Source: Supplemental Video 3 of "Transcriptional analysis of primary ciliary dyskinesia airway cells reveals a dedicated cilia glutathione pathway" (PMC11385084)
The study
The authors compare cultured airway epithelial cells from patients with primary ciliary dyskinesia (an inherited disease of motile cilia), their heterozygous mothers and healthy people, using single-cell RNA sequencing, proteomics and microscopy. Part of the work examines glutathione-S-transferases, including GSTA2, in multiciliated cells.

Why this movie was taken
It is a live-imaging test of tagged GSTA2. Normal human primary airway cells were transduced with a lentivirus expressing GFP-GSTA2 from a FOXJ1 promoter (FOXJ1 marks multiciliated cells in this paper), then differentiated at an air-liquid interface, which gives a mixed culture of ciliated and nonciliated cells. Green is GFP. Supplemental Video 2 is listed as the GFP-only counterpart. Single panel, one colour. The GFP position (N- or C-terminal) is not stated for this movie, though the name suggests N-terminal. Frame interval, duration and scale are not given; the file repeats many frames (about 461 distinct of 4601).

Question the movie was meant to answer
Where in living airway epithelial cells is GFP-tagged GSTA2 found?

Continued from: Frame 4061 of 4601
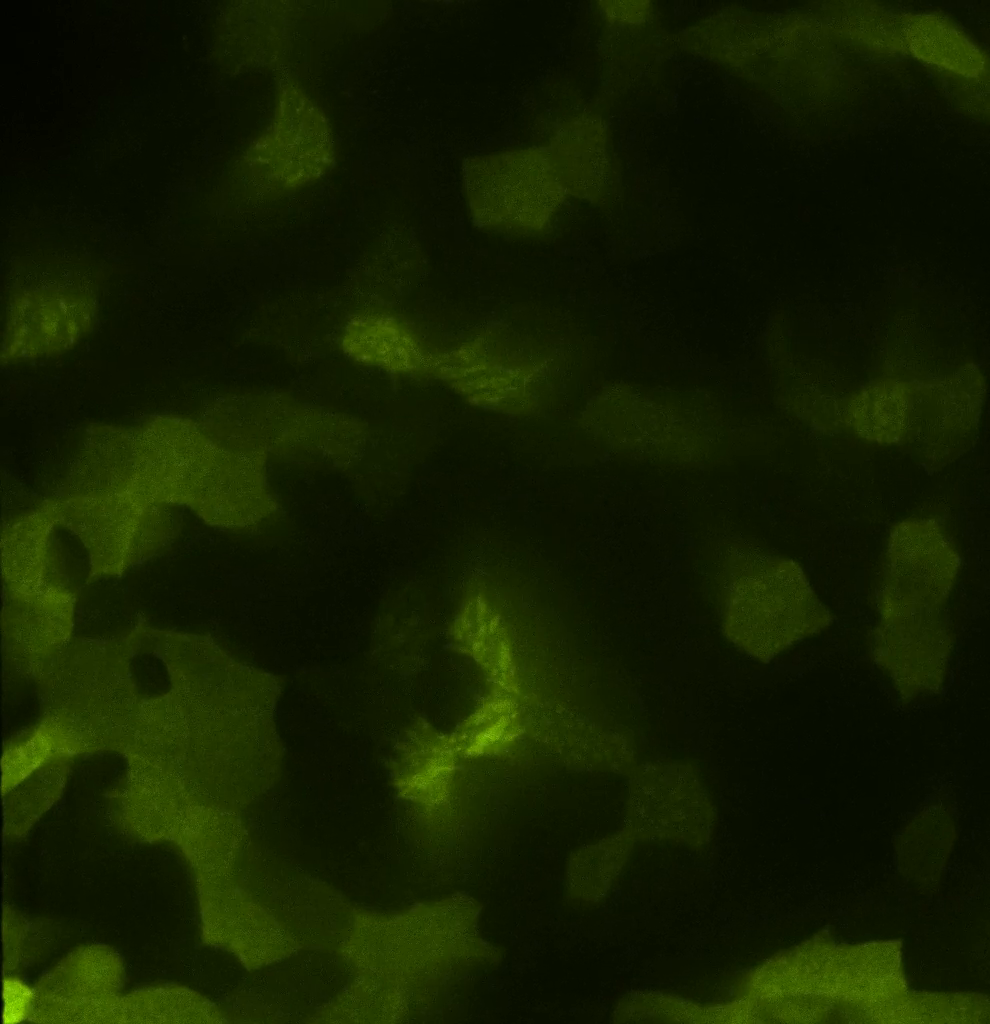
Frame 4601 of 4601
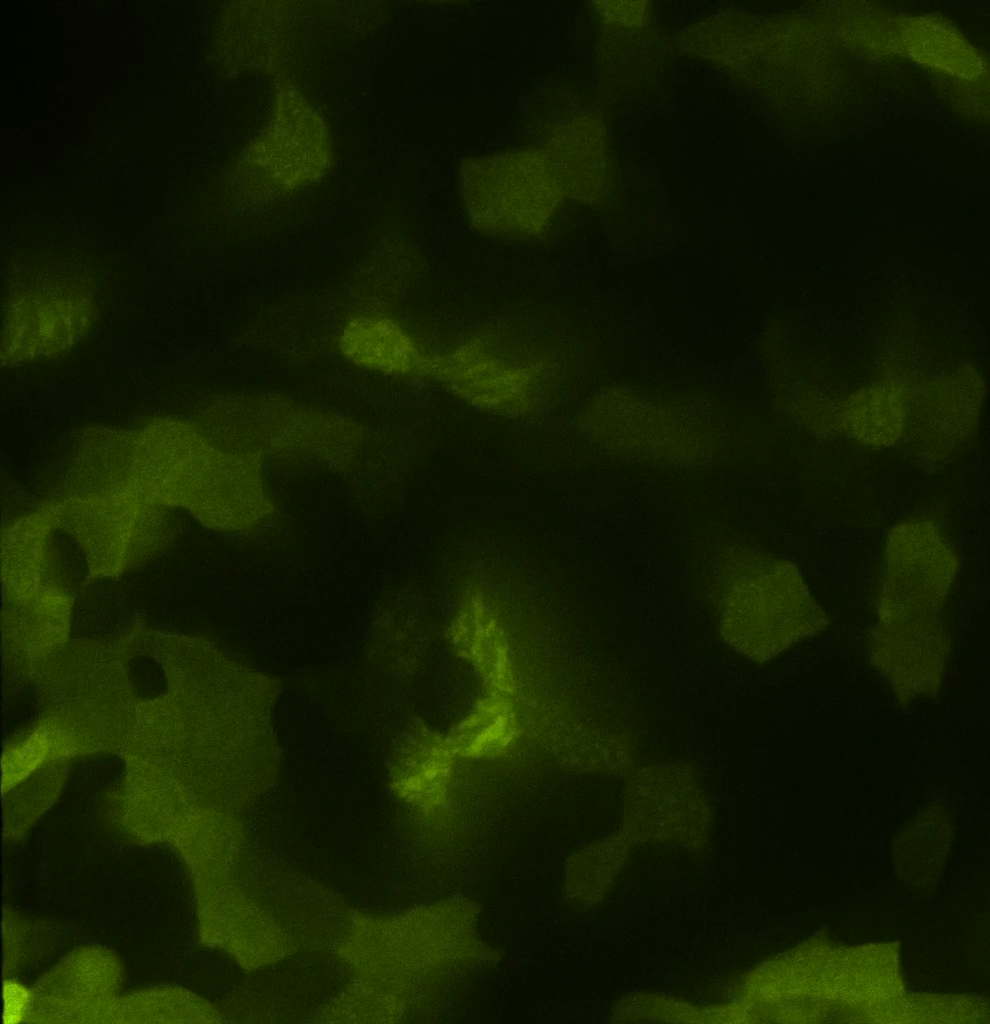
The multiciliated cells are still beating at the end of the movie, with GFP-GSTA2 in their cilia and no lasting shift in its distribution. The right-hand tuft of the upper-middle pair makes about 14 more swings in this interval, the lower central bundle about six and the left tuft about five. Each returns to a familiar arrangement, so the final posture is one beat phase and not an end state.

The central group is about 12% dimmer than at the start and other tufts about 3 to 7% dimmer; cell bodies range from about 12% dimmer to slightly brighter. Dark areas faded at least as much, so bleaching or a slow focus change explains this better than transfer between cilia and cytoplasm. The sheet has drifted by about a quarter of a cell width without rearranging, and the GFP-free gap persists, slightly smaller and darker.

The movie therefore places the fusion protein along motile cilia and in the cytoplasm of expressing cells. In cilia, GSTA2 could probably detoxify reactive lipid products close to the axoneme and membrane, but neither enzyme activity nor binding is tested here. Selective targeting still depends on comparison with GFP alone, and overexpression may broaden the distribution beyond that of native GSTA2.

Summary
Multiciliated cells bend their cilia with ATP-powered dynein motors to move mucus across the airway, and this culture tests where GFP-GSTA2 sits in such cells. From frame 1, the fusion protein marks tufts of fine parallel cilia and also fills polygonal cell bodies, as a soluble enzyme would. From frame 1 to 4601, the cilia make repeated, rhythmic excursions around a fixed arrangement, while evenly filled cells show no rhythm. Some dim speckled cells flicker too, so they are probably ciliated. The splayed strands at the lower end of the central group are present throughout; no tuft opens, closes or loses its strands for good. Apparent rhythms differ between cells, slow together in many tufts before about frame 1800 and then change at once. Cells keep their borders and share one slow drift of about a quarter of a cell width. Signals fade by up to about 12% in tufts and cells, with dark areas fading too, so there is no sign of transfer between cilia and cytoplasm, though rapid exchange could be hidden. No frame interval is given, so beat frequency cannot be stated.

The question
GFP-GSTA2 is found along motile cilia and throughout the cytoplasm of expressing cells. Frame 1 shows both sites; the ciliary site is confirmed because the signal moves with the strands while neighbouring borders hold still. Signal in strands projecting over a dark neighbour shows that it is not confined to the ciliary base.

The movie answers clearly that the tagged protein reaches cilia, but only partly what that means. It cannot separate targeting or binding from diffusion, or measure enrichment within one cell. The paper's GFP-only movie shows GFP filling cell bodies, but its plane is blurred and resolves no cilia, so it does not show whether free GFP enters them. The paper's antibody rendering shows GSTA2 staining as a layer of fine strands above the nuclei, which supports a ciliary site for the native protein if the antibody is specific. GFP alone imaged at the ciliary plane is the key comparison.

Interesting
1. Many evenly filled cells show no visible cilia and no rhythm throughout. They may be multiciliated cells cut below their cilia, cells still building cilia, or cells with leaky promoter activity. Confidence is high in the observation but low in the cause. Z-stacks with acetylated tubulin and FOXJ1 staining would distinguish these.

2. Around frame 1800, tufts far apart change apparent rhythm together, most looking faster but the left tuft slower. Opposite, simultaneous changes suggest sparse sampling of a fast beat, with a shift in image timing or a shared condition such as temperature. Confidence is high in the change and low in its cause. High-speed imaging with recorded timestamps and temperature would decide.

3. The broad cell's GFP-free gap persists from frame 1 to 4601, shrinking by less than a tenth. It could be the narrow apex of a nonexpressing neighbour, perhaps a secretory cell, or a vacuole. Confidence is high that it persists but low on its identity. ZO-1, mucin and membrane labels in z-stacks would decide.

